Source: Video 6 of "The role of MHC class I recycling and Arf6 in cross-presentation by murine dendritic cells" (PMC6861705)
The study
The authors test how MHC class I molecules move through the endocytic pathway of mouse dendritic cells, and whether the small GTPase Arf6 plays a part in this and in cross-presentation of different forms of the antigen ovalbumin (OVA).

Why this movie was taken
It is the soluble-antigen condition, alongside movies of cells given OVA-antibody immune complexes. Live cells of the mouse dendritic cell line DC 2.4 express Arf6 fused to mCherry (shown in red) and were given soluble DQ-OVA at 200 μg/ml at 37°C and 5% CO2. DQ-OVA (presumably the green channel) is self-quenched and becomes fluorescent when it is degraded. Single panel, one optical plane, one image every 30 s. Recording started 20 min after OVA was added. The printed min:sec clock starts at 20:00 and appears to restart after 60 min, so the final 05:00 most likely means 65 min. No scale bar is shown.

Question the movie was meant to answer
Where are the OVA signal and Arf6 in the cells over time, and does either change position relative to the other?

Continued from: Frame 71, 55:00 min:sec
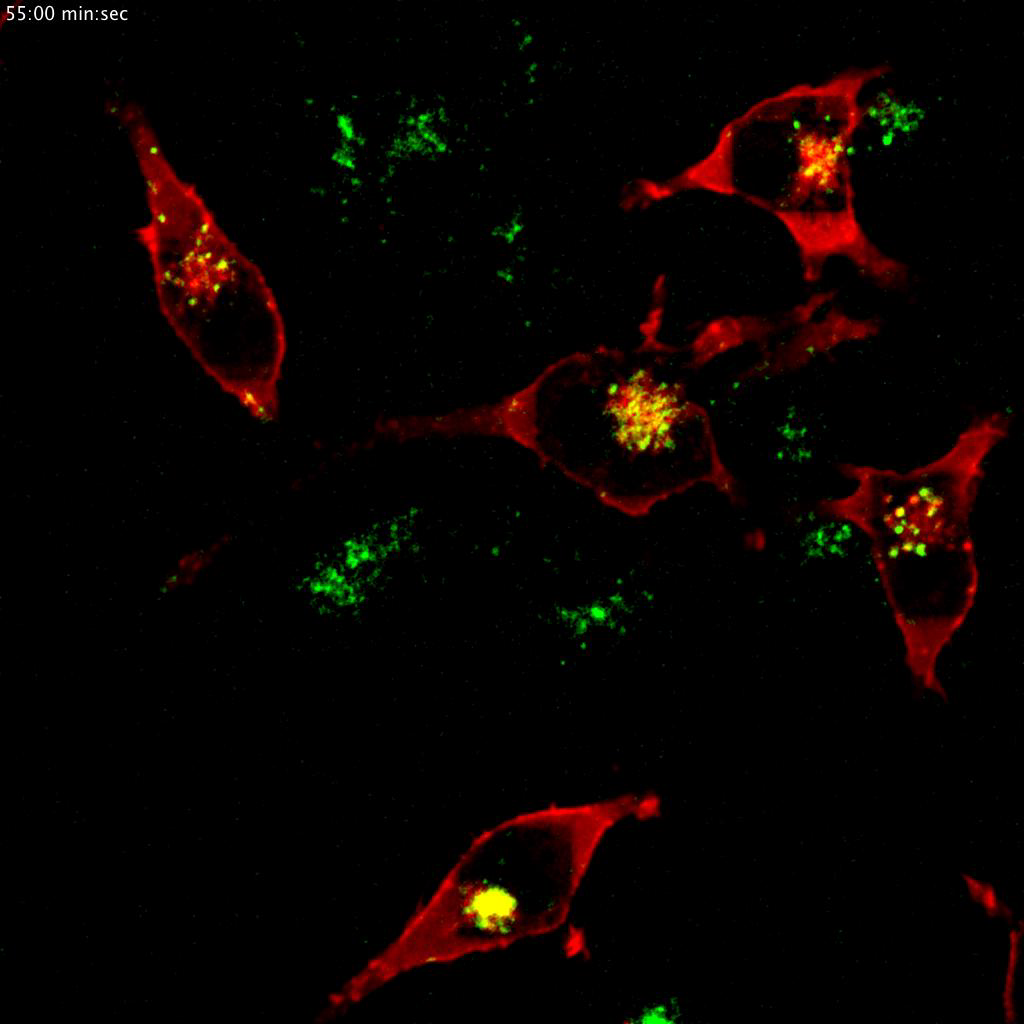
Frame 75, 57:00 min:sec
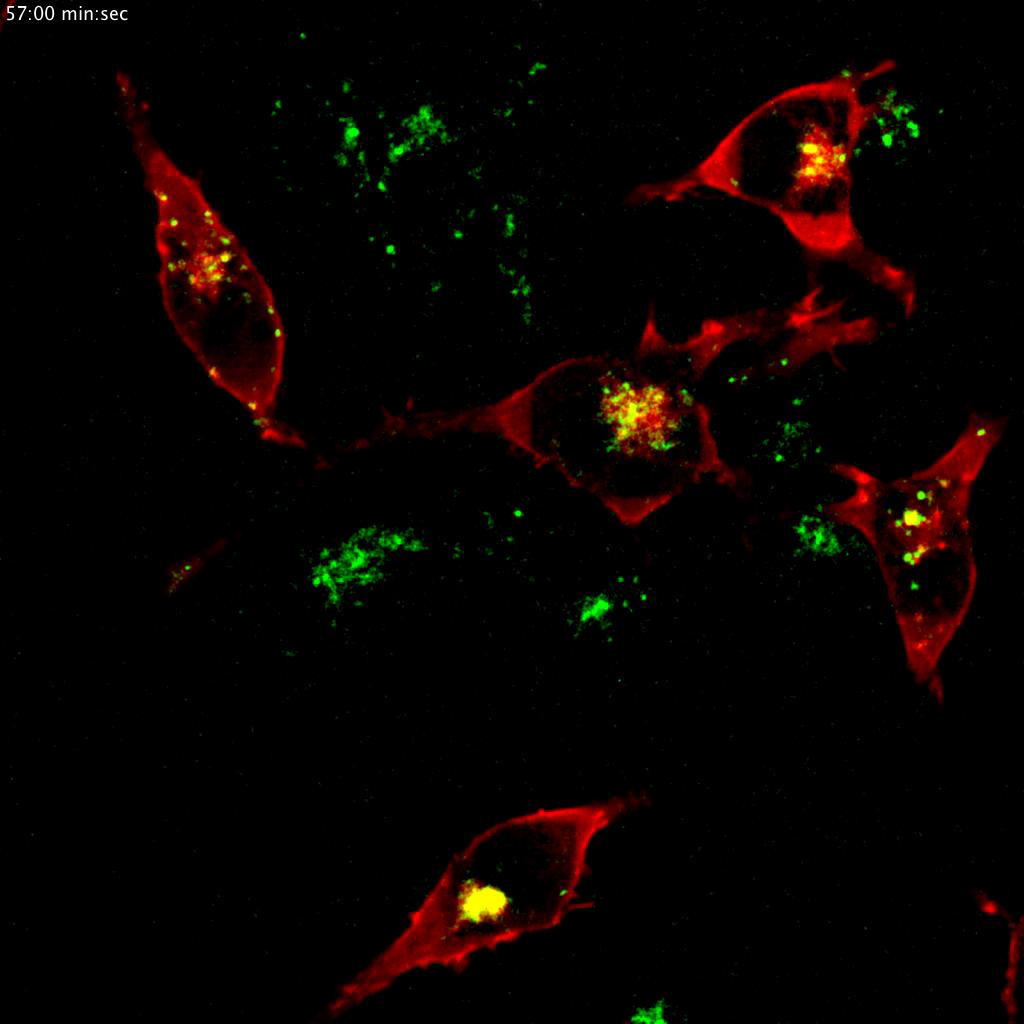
The rightmost dendritic cell now gathers its OVA-degrading vesicles into a larger structure. The separate round puncta of 55:00 give way by 56:00 to a bright central body overlapping Arf6, which is rounder by 57:00 with smaller puncta around it. The cell's total central OVA signal hardly changes meanwhile, so this looks like rearrangement of existing vesicles, by fusion or tight clustering, rather than a burst of proteolysis. A punctum at this cell's arm tip at 56:30 lies slightly further in by 57:00, consistent with inward transport.

In the upper right cell, OVA draws into brighter patches over the Arf6 cluster from about 56:00 as most outlying puncta disappear, with little rise in total signal, again probably inward gathering. The central cell does the opposite, with more Arf6 visible between OVA puncta by 57:00, while its loose row toward the process persists. The upper left cell again shows puncta along the edges beside its nucleus. The lowest cell's overlap stays compact.

The central cell forms two Arf6 rings at 55:30 that collapse into knobs within 30 s, favouring short-lived ruffle cups over sealed macropinosomes. The lowest cell's side body is gone by 56:30, so it was probably another transient fold.

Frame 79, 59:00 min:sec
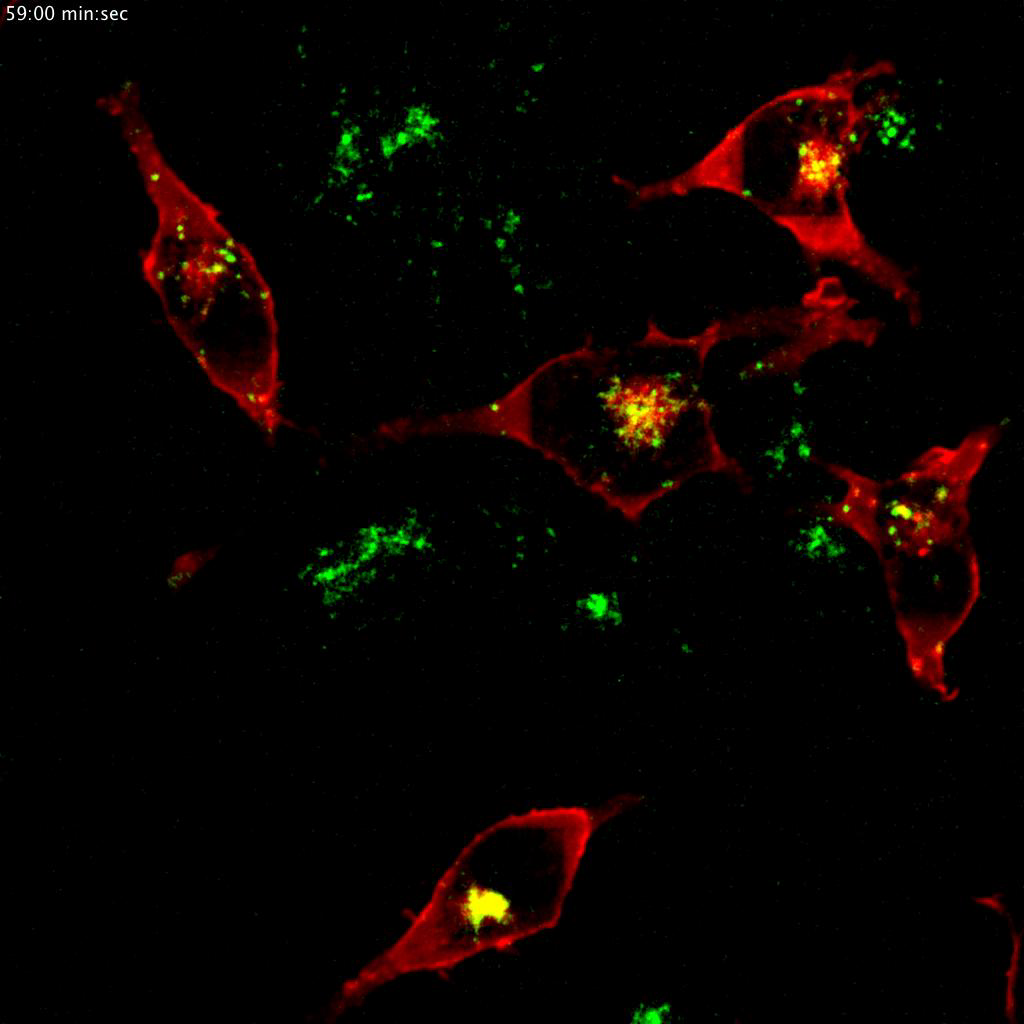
The rightmost dendritic cell now moves OVA-degrading endosomes both inward and outward. OVA puncta shift from near the arm tip down the arm by 58:00, and by 59:00 the signal lies near its base, consistent with dynein-driven transport. Meanwhile a bright OVA punctum that left the central group passes over or beside the nucleus and reaches the far edge by 58:00, so this cell's traffic is not only inward. Its large central OVA body stays compact through 58:00, then looks more irregular and divided by 59:00, with puncta around it. This favours tight clustering over stable fusion, though fission or a focal shift is possible.

In the central cell, small OVA puncta scatter across its body from 57:30, several carrying weak Arf6, and by 59:00 some lie along the lower edge and at the base of the opposite process. They hold only about a tenth of the cell's OVA signal, and the rest stays at the cluster. This is probably another outward excursion. The upper right cell's overlap persists, and the lowest cell's stays compact.

At the surface, the central cell's ruffle collapses by 58:00, branches, then curls into an Arf6 ring at 59:00. The lowest cell's side hook forms at 57:30 and is gone by 59:00, again a transient fold; uptake remains unseen.

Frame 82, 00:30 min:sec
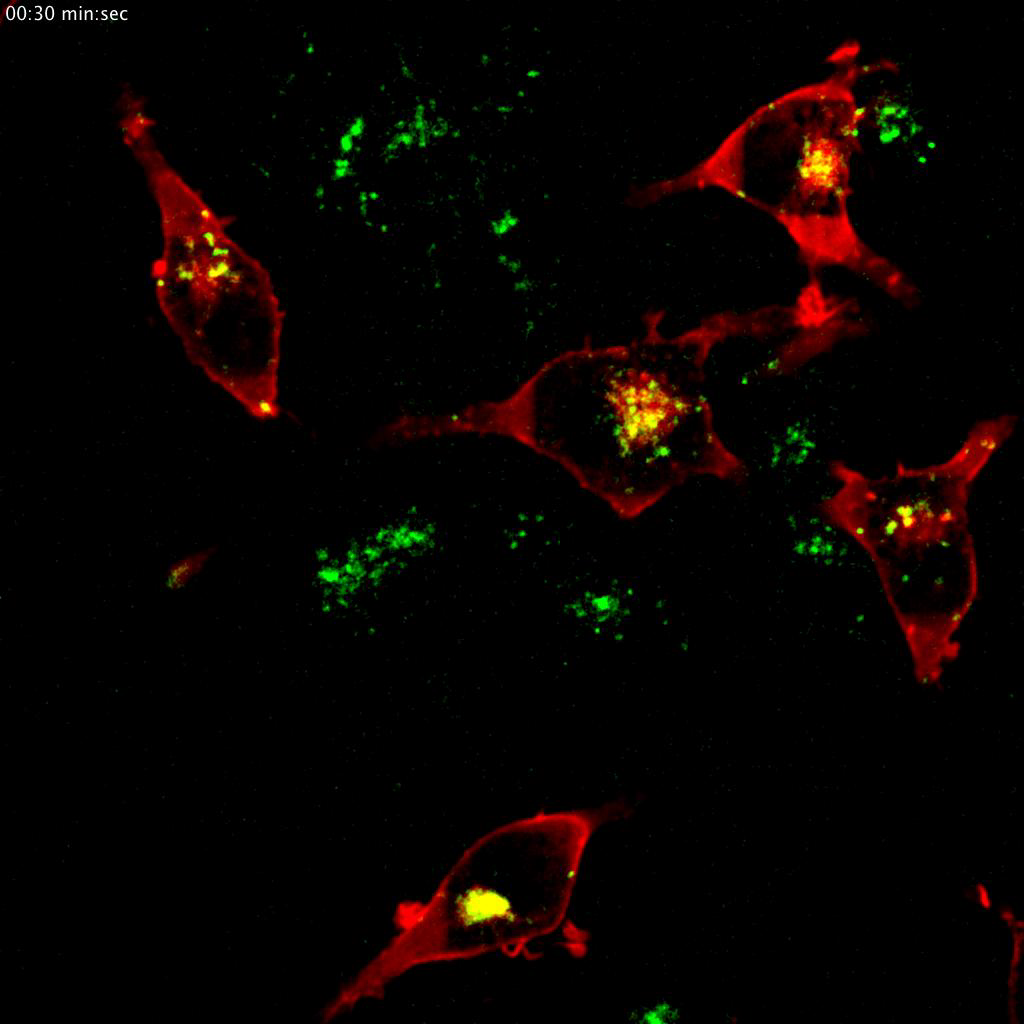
The central dendritic cell gathers its OVA-degrading vesicles back to the central Arf6 compartment, so the scatter at 59:00 was temporary. The lower edge clears from 59:30, and by 60:30 (clock restarted) bright puncta also sit at the cluster's lower margin, carrying only weak Arf6. The upper left cell similarly loses most edge and process puncta, keeping OVA around its cluster and at the rear tip. Inward microtubule transport probably contributes, though paths are not resolved.

In the rightmost cell, the central OVA body rounds up at 59:30 and is divided again by 60:00, favouring loose clustering over stable fusion. Puncta reappear near its arm tip, so its inward traffic has not emptied the periphery.

The central cell's ring collapses at 59:30, reopens as loops, then crumples. A thin Arf6 strand links it to the upper right cell from 60:00, probably surface contact. The lowest cell raises several side folds and loops by 60:30 while its overlap stays compact; uptake remains unseen.

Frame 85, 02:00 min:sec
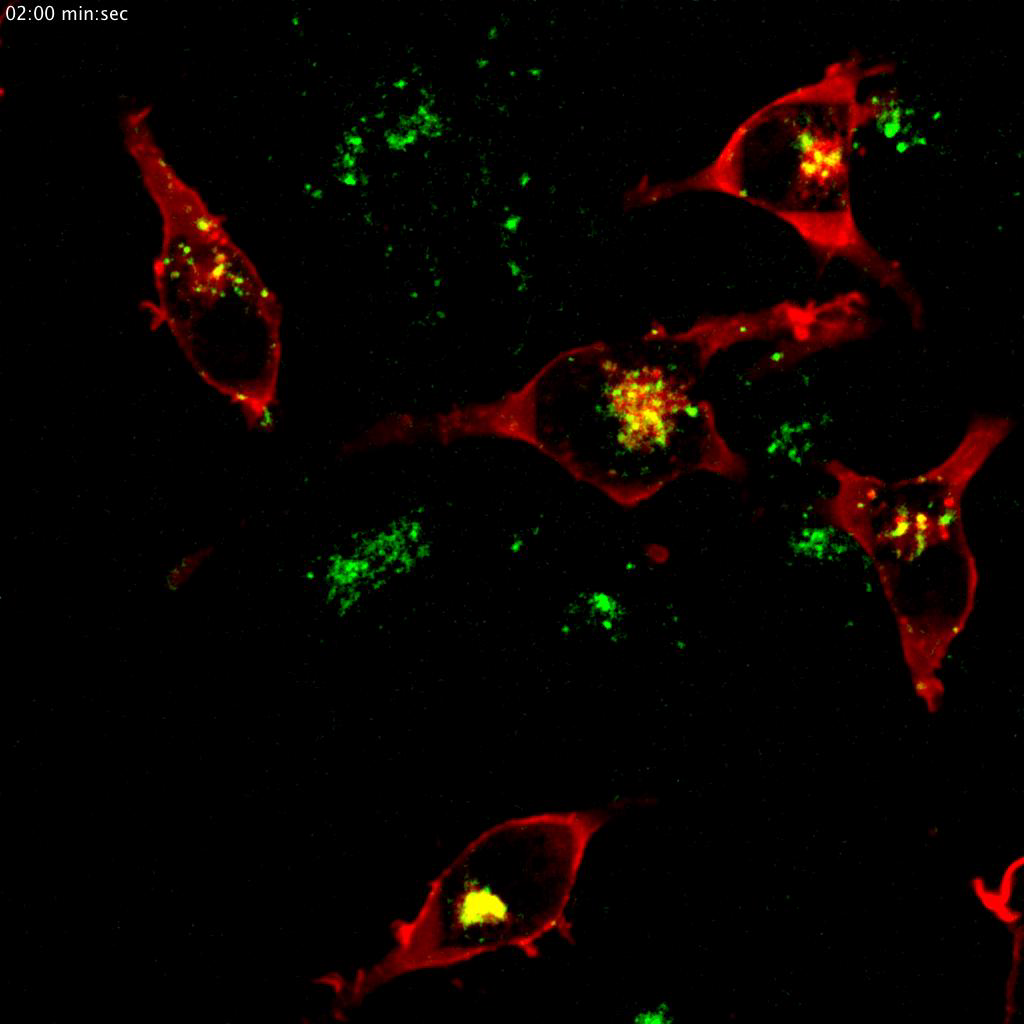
The dendritic cells loosen their OVA-degrading vesicles again without moving the central Arf6 compartment. In the upper left cell, puncta spread into the neck and along the edges by 61:30 (clock restarted), and at 62:00 they are smaller and scattered around the cluster, probably another outward excursion. In the central cell, the lower-margin puncta disperse, then a bright OVA punctum sits at the cluster's side by 62:00 with a small Arf6 spot of its own, so it has not shed Arf6 in leaving the cluster. Other puncta appear along its upper process from 61:30, while one in the lower upper process stays nearly still. The upper right cell gains an OVA patch, also Arf6-positive, at its cluster's nuclear margin.

The rightmost cell clears its arm of OVA by 62:00 as its central puncta become elongated, perhaps through clustering or tubulation. The lowest cell's overlap stays compact.

The strand between the central and upper right cells thins and is no longer continuous by 62:00, favouring brief contact. The lowest cell's side loops collapse into short points, again transient folds.

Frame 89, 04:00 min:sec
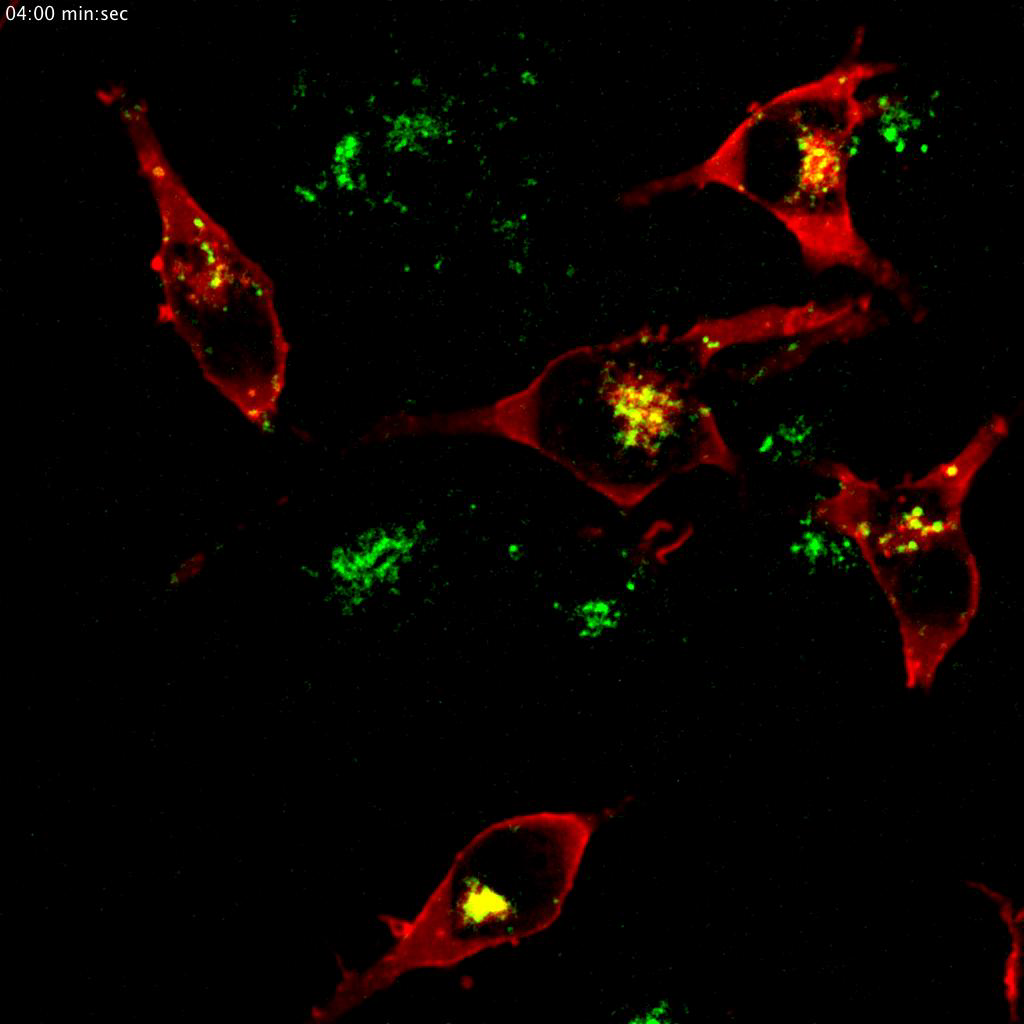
The dendritic cells keep their main sites of OVA proteolysis at central Arf6 while vesicles regroup around them. In the rightmost cell, the elongated OVA bodies become separate round puncta by 62:30 (clock restarted), then crowd into a looser chain by 64:00, again favouring shifting clusters over stable fusion. A punctum carrying both OVA and Arf6 stays near the base of this cell's arm from 62:30, so not every peripheral endosome moves inward promptly; it may be tethered or paused. The upper left cell gathers its puncta by 63:00, then spreads some to its edges, another reversible excursion. In the central cell, overlap persists as the bright side punctum fades and others appear at the upper process base by 64:00. The lowest cell's overlap stays compact.

The central and upper right cells touch again through thin Arf6 strands at 62:30 to 63:00, then separate, supporting brief contact. Below the central cell, an isolated Arf6 patch becomes a folded ribbon. It lies off the underside point where this cell earlier raised short ruffled extensions, so it is probably one of its ruffles whose connection lies outside the plane.

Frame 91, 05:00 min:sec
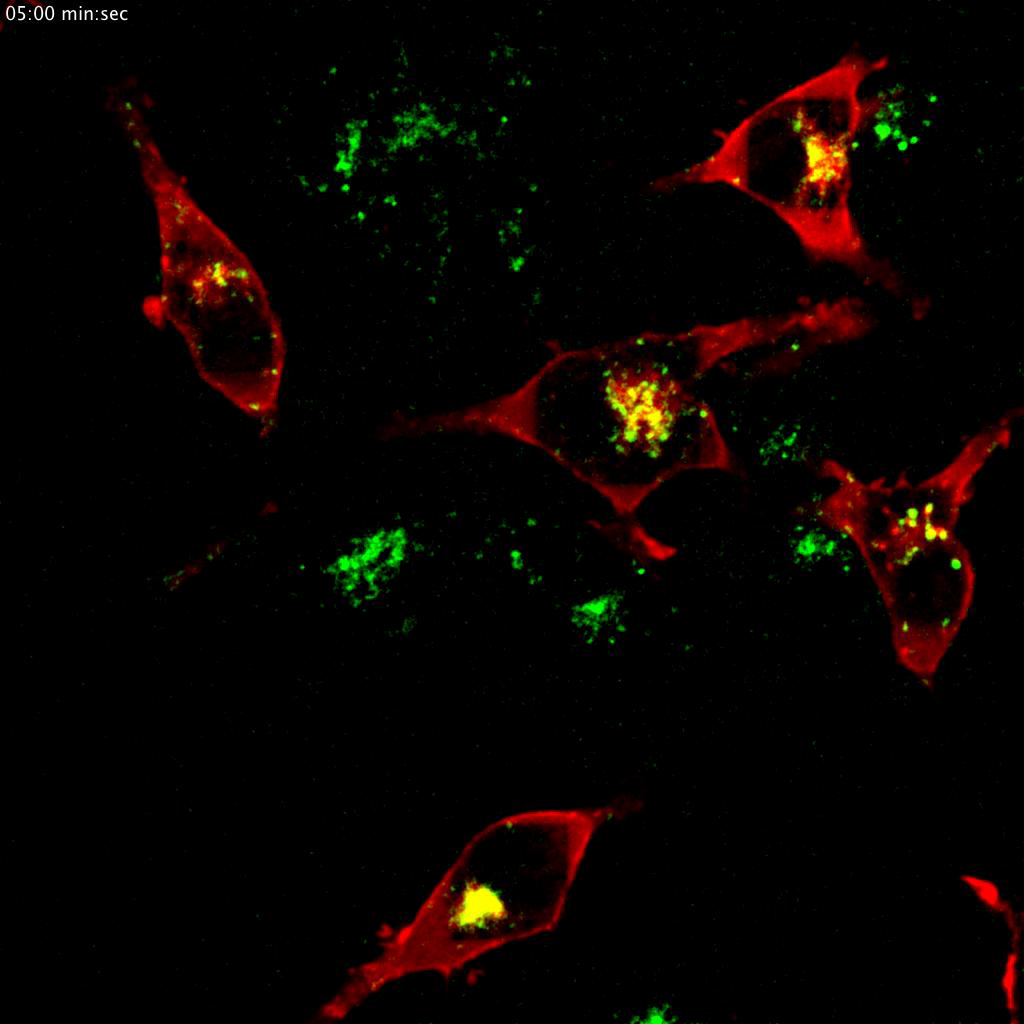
The dendritic cells end the recording with OVA proteolysis still centred on perinuclear Arf6, while vesicles around it keep exchanging places. In the upper right cell, overlap strengthens by 65:00 (clock restarted), and the upper left cell draws its neck puncta back to the cluster. The central cell clears its upper process base as distinct round puncta line its cluster's margin. In the rightmost cell, the arm-base punctum is gone by 65:00, ending its long pause. A bright OVA punctum with only weak Arf6 appears beside the nucleus at 64:30 and shifts along the edge toward the central puncta, consistent with inward transport. The lowest cell's overlap stays compact.

The isolated Arf6 ribbon closes into a ring at 64:30, then becomes a sheet meeting the central cell's underside point, which supports it being this cell's ruffle.

Across the movie, OVA vesicles shift reversibly around a stable Arf6 compartment, many carrying some Arf6 with them; shared membrane and surface return remain unproven.

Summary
Dendritic cells internalise soluble protein and cleave it in endosomes, and some of its peptides can reach MHC class I. Here DQ-OVA reports the cleavage. At 20 min after OVA addition, small OVA puncta already lie in or beside a dense Arf6 cluster near the nucleus, probably the recycling compartment. Across the field the signal then rises almost steadily, about fivefold by 65 min, consistent with continuing uptake and proteolysis. Cells differ in timing. The lowest cell's overlap grows about fourfold by 37:30, then levels off where the display saturates. The central and upper right cells' overlap climbs more than tenfold through most of the recording. The rightmost cell stays low until about 43 min, then rises about fourfold by 50 min.

Around these clusters, OVA vesicles make reversible excursions. The central cell's chain over the nuclear side at 37:30 breaks up within about a minute, and the rightmost cell's arm punctum moves inward at 46:30 to 48:30, while another crosses to its far edge by 58:00. Microtubule motors probably drive these movements; in other dendritic cells kinesin-1 controls early endosome traffic and the splitting of antigen-bearing tubules (PMC7156633). Arf6-rich ruffles fold and collapse throughout, while the main Arf6 clusters stay put. The rightmost cell, with round Arf6 vesicles, is the exception.

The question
The movie answers this partly. OVA being degraded is concentrated at perinuclear Arf6 from 20:00 to the end, most clearly in the central, upper right and lowest cells. In the central cell, puncta clearly away from the cluster hold only a few per cent of the OVA signal, at most about 13% after the first images. OVA puncta change position, moving to the cluster's margin, edges and processes (37:30, 57:00) and regrouping (40:30, 60:30), whereas the main Arf6 clusters stay in place. No lasting separation or sustained outward flow appears.

The overlap is more than two signals filling the same region. Inside the central and lowest cells' clusters, local OVA peaks fall on local Arf6 peaks (correlation about 0.4 early and 0.65 to 0.75 late, none when one signal is displaced slightly); it is weaker in the upper right cell. Roughly half or more of the central cell's puncta outside its cluster still carry an Arf6 spot, dimmer than the cluster but brighter than anything on OVA in non-expressing neighbours, so leakage of the OVA signal does not explain it.

One optical plane at this resolution still cannot prove shared membrane, especially in the lowest cell's saturated overlap, which a less saturated view (Video 7) resolves into packed patches until about 47 min. That view also shows diffuse Arf6 that looks dark here, so an apparently Arf6-free surrounding should not be over-read. Intact OVA is dark, so uptake and the first 20 min are missing. MHC I is not labelled, so recycling and cross-presentation are not tested; a review judged MHC I recycling in mouse dendritic cells not yet conclusively shown (PMC6330327).

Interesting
First, OVA signal also grows more than tenfold and draws closer together where no Arf6-mCherry is visible, as below and left of the central cell by 57:00. Perinuclear gathering may not need the overexpressed fusion, although endogenous Arf6 remains. I am moderately sure; a membrane dye and Arf6 knockout cells would test it.

Second, cells differ: the lowest cell holds one compact OVA mass, the upper left cell keeps dispersed puncta, and the rightmost cell has round Arf6 vesicles, discrete OVA bodies and a late rise. The difference is clear, but its cause is unknown. Arf6 dose, route of uptake or endosome maturation could explain it; graded expression with Rab11, EEA1 and LAMP1 markers in 3D would help.

Third, Arf6 ruffles repeatedly curl into rings at process tips, especially in the central cell, and often collapse within 30 to 60 s. Many could be macropinocytic attempts that fail to close. The folding is clear, failed closure a guess. Fast volumetric imaging with an always-fluorescent dextran and a PI(3)P probe would test it.

